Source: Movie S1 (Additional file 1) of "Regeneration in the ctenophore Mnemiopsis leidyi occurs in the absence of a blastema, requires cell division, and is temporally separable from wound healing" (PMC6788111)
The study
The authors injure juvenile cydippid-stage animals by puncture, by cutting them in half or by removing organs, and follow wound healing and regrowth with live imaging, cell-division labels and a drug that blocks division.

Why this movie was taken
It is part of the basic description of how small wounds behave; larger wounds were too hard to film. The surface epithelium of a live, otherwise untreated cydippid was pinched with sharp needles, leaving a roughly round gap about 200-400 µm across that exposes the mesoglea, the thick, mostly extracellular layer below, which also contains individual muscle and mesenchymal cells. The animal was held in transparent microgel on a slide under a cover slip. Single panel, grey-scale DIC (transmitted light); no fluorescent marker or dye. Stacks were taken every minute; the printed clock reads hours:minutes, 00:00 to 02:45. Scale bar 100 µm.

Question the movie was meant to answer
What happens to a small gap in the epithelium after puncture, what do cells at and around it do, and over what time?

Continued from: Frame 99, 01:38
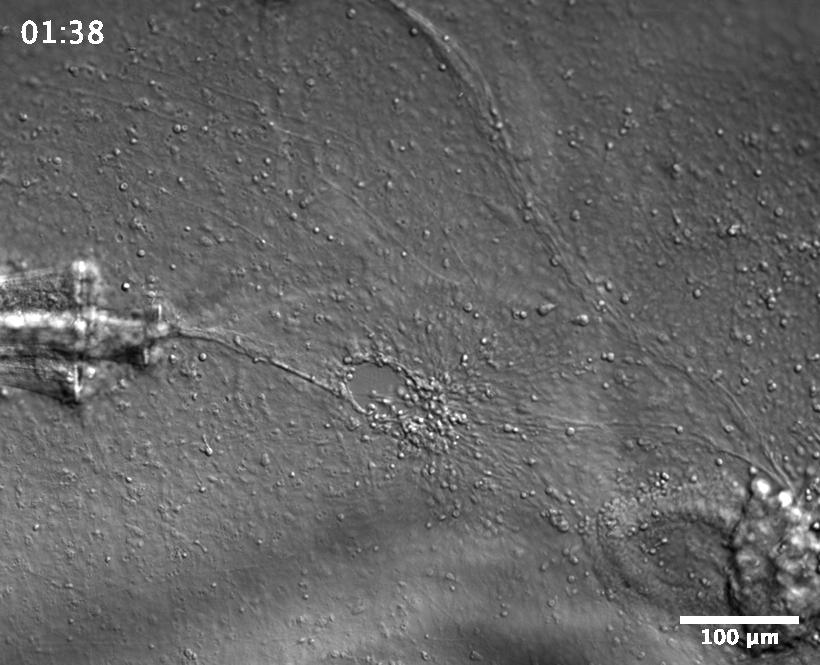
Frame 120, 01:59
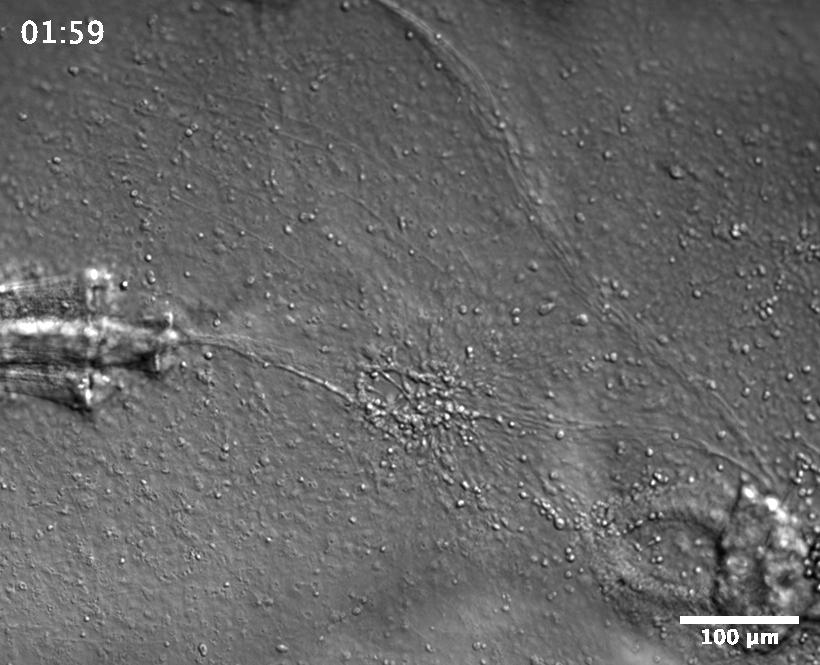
The wound nearly seals, reopens, then nearly seals again, so first contact across the gap is not yet a stable join. From 01:43 thin processes stretch across the opening, and by 01:46 they and rounded cells fill most of it. At 01:47 the margin bounds bare mesoglea again, and by 01:49-01:52 the gap is about 45 µm across, as wide as at 01:38. The comb row and apical organ are not drawn apart as it opens. The comb row's one abrupt shift, about 15 µm at 01:52, comes after the reopening, is partly toward the wound, and reverses within two minutes, so it cannot be the cause. Probably the slender bridges gave way under tension already stored in the surrounding sheet, or local muscle pulled on it.

The reopened rim stays smooth and unbroken, and it draws in again within about seven minutes. Division could hardly supply new tissue that fast; elastic recoil, rim contraction or renewed bridging fits better.

Processes reach over the gap again from 01:55, and at 01:59 only a small space remains, crossed by thin, spindle-like cells. DIC cannot tell whether they are epithelial or mesenchymal. Rounded cells now surround the site more evenly, and seam formation is still unproven.

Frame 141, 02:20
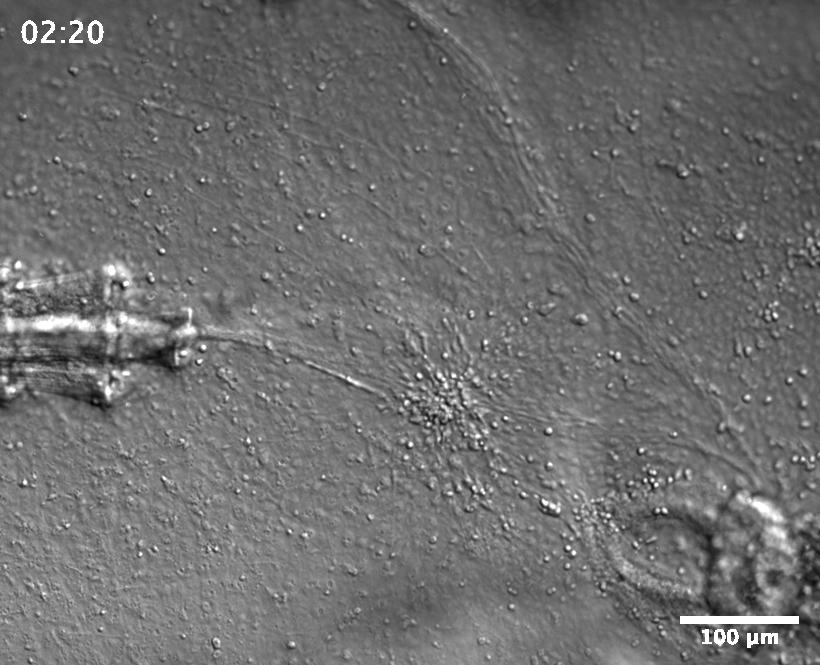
The margin now meets across the last space, and this time the join lasts: the gap left at 01:59 is still open at 02:02, narrows to a slit by 02:06, and is filled by rounded cells from 02:10 through 02:20. The comb row drifts about 15 µm toward the wound, so slack may have helped the edges meet, and the new join has not yet been tested by an outward pull.

Closure leaves the surrounding sheet under strain. The strand from the comb row lengthens by roughly 15 µm as its attachment moves toward the apical organ, and rows of cells and fine lines radiate from the site like gathered cloth. This suggests that existing epithelium was drawn together, probably by rim contraction, fine protrusions or both. The rounded cells stay heaped at the centre, so the sheet has not visibly smoothed. DIC cannot show whether the epithelium beneath them is continuous.

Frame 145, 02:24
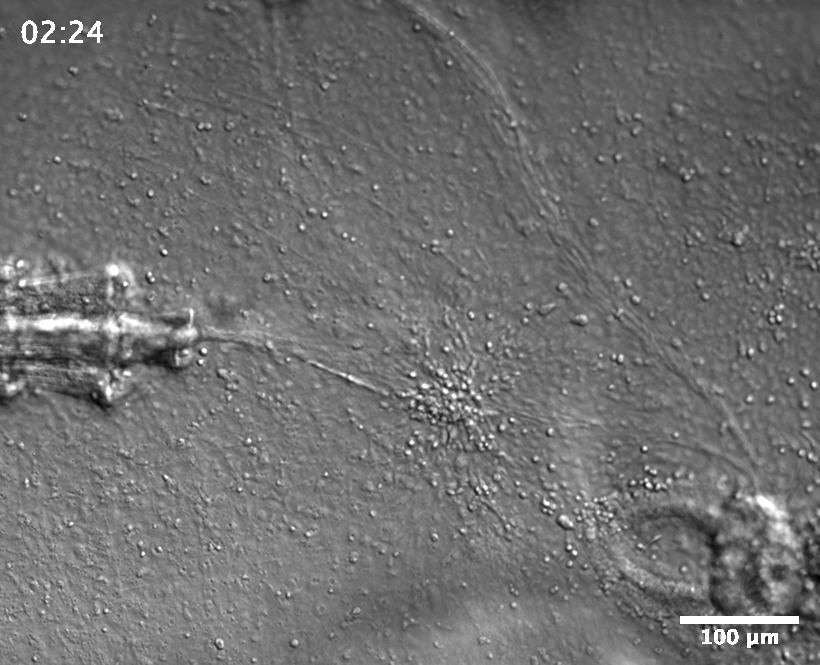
The join holds, with no bare mesoglea reappearing among the heaped rounded cells through 02:24. The comb row and its strand barely move, so this is persistence under rest, and the seam has still not been tested by an outward pull.

The surrounding epithelium has not visibly relaxed. Rows of cells and fine lines still converge on the site, including on its lower side, so tissue gathered during closure probably remains under tension or in small folds. The central cells stay heaped rather than spreading flat, so remodelling has not visibly begun.

Between the wound and the apical organ, a tight group of rounded cells pulls apart from about 02:22. One larger body, drawn out with a narrow front at 02:23, shifts roughly 15 µm toward the organ while its partner stays near its starting place. The elongated outline favours active crawling, though passive displacement of a loosely attached cell remains possible. The separation alone does not show division, because the group already contained more than one body.

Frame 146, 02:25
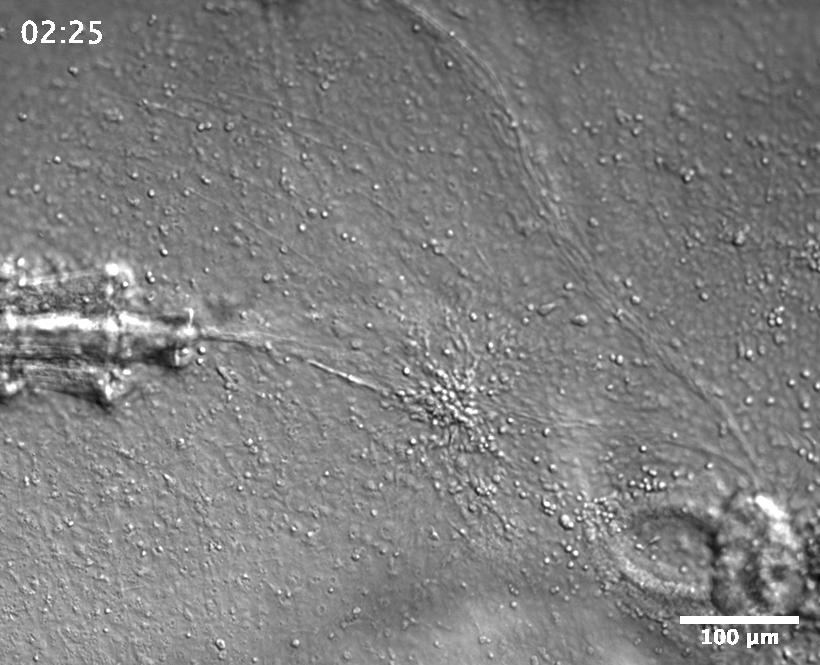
The closed site holds with no visible change over this minute. The heaped rounded cells keep bare mesoglea covered, and the rows of cells and fine lines still converge on them, so the gathered epithelium has neither relaxed nor begun to flatten. The comb row, its strand and the apical organ stay in place, so the join has again not been tested by a pull; its persistence shows only that it does not spontaneously reopen at rest. Small differences in how sharply the central cells appear could come from focus and are not evidence of rearrangement.

The two rounded bodies that separated between the wound and the apical organ now keep nearly the same spacing. The larger one has therefore paused, which fits either an intermittently crawling cell or a loosely attached one that has come to rest.

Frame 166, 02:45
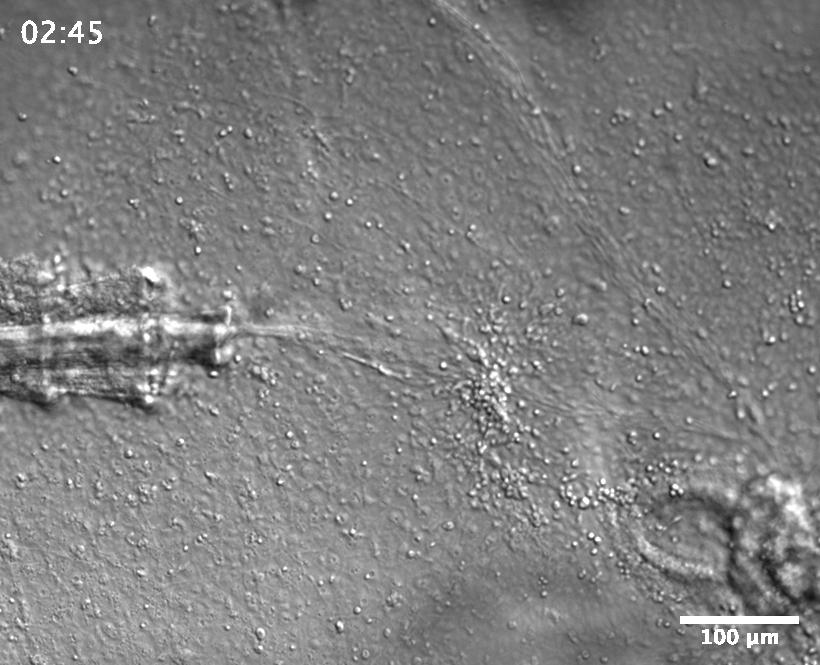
The seal persists to the end of the recording, with no bare mesoglea visible at the site since 02:10. The comb row, its strand and the healed site drift together by about 30 µm toward the apical organ, which itself moves only about 15 µm. The strand barely changes length, so the site travels as part of a continuous, mechanically linked sheet. Because this drift shortens the tissue between wound and organ, it compresses the join rather than testing it against a pull.

From about 02:35 the roundish heap of cells narrows into a ridge lying across the comb row-to-organ axis, with more rounded cells spread along its lower side. Compression or folding could explain this, as could early rearrangement of the gathered cells. Rows still radiate from the site, though less distinctly, so tension may be easing or focus may have shifted.

The wound thus sealed in about two hours, mainly by drawing in existing epithelium, but the surface has not flattened. DIC cannot exclude some cell division or show whether the heaped cells are epithelial or mesenchymal.

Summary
The *Mnemiopsis* surface epithelium closed a puncture by drawing its intact margin inward over the mesoglea, against pulls from the surrounding body, while mesogleal cells travelled to the edge and slender cells bridged the last gap. Until about 00:15 the gap mainly changed from an oval of 155 by 280 µm towards a circle, as the comb row and apical organ moved apart. True closure was evident by 00:23. It continued unevenly to 136 by 128 µm at 00:48 and 45 by 36 µm at 01:38.

From about 00:48 the margin also drew in the sheet behind it: strand attachments moved toward the gap and fine lines converged on the rim. Rounded cells, probably including mesenchymal cells, gathered there. From 01:24 thin processes and a spindle-shaped cell spanned the narrowing gap.

The opening was nearly filled at 01:46, was bare again from 01:47 to about 01:54, and was nearly filled again at 01:59. Rounded cells covered the site from 02:10. The cover lasted to 02:45, though the cells remained heaped. Rim contraction, thin protrusions or both probably powered closure.

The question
The movie partly answers it. It clearly shows that the small gap closes in about two hours (00:00, 00:23, 00:48, 01:59, 02:10), and that the margin advances as a coherent edge, at times against tissue movement. The fast re-closure from 01:52 to 01:59 shows that existing tissue can cover the space without new cells.

What the cells do is partly visible. Small mesogleal cells cross the open gel at roughly 10-15 µm per minute, in different directions, and several reach the edge (00:05-00:12, 00:23, 00:31, 00:45-00:48). Thin processes span the gap at 01:28-01:36, 01:43-01:46 and 01:55-01:59. A later review, citing this study, likewise describes mesogleal cells joining marginal epithelial cells, and filopodia closing punctures (PMC8228598). Unlabelled DIC cannot establish the cells' identity, an actin cable, the absence of division or a continuous epithelium at 02:45.

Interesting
1. *Rounded cells concentrate on the apical organ side.* They form a band by 00:48 and a rosette by 01:17, beneath converging lines. Some mesogleal cells were seen arriving there, but crowding at a tension focus could add to it. The asymmetry is clear, its cause is not. Photoconverting mesogleal or epithelial cells before wounding would trace their origin; laser cuts would measure tension.

2. *The near-closed wound reopens and recovers within minutes.* The first bridges are slender processes, which may fail before firm junctions form, and the rim apparently stays able to close. I am confident of the reopening, and that the comb row's jump at 01:52 did not start it, because the gap was already wide by 01:49. Stored tension in the sheet is a guess. Muscle relaxants, controlled stretch and junction staining at successive times would test this.

3. *The strands from comb row and apical organ are drawn to one site.* They converge at the nearly closed wound at 01:59. If they are a cut ciliated groove, closure may realign its ends for reconnection. Convergence is clear, their identity probable, reconnection a guess. Ciliary staining and filming whether beat waves cross the healed site would test it.

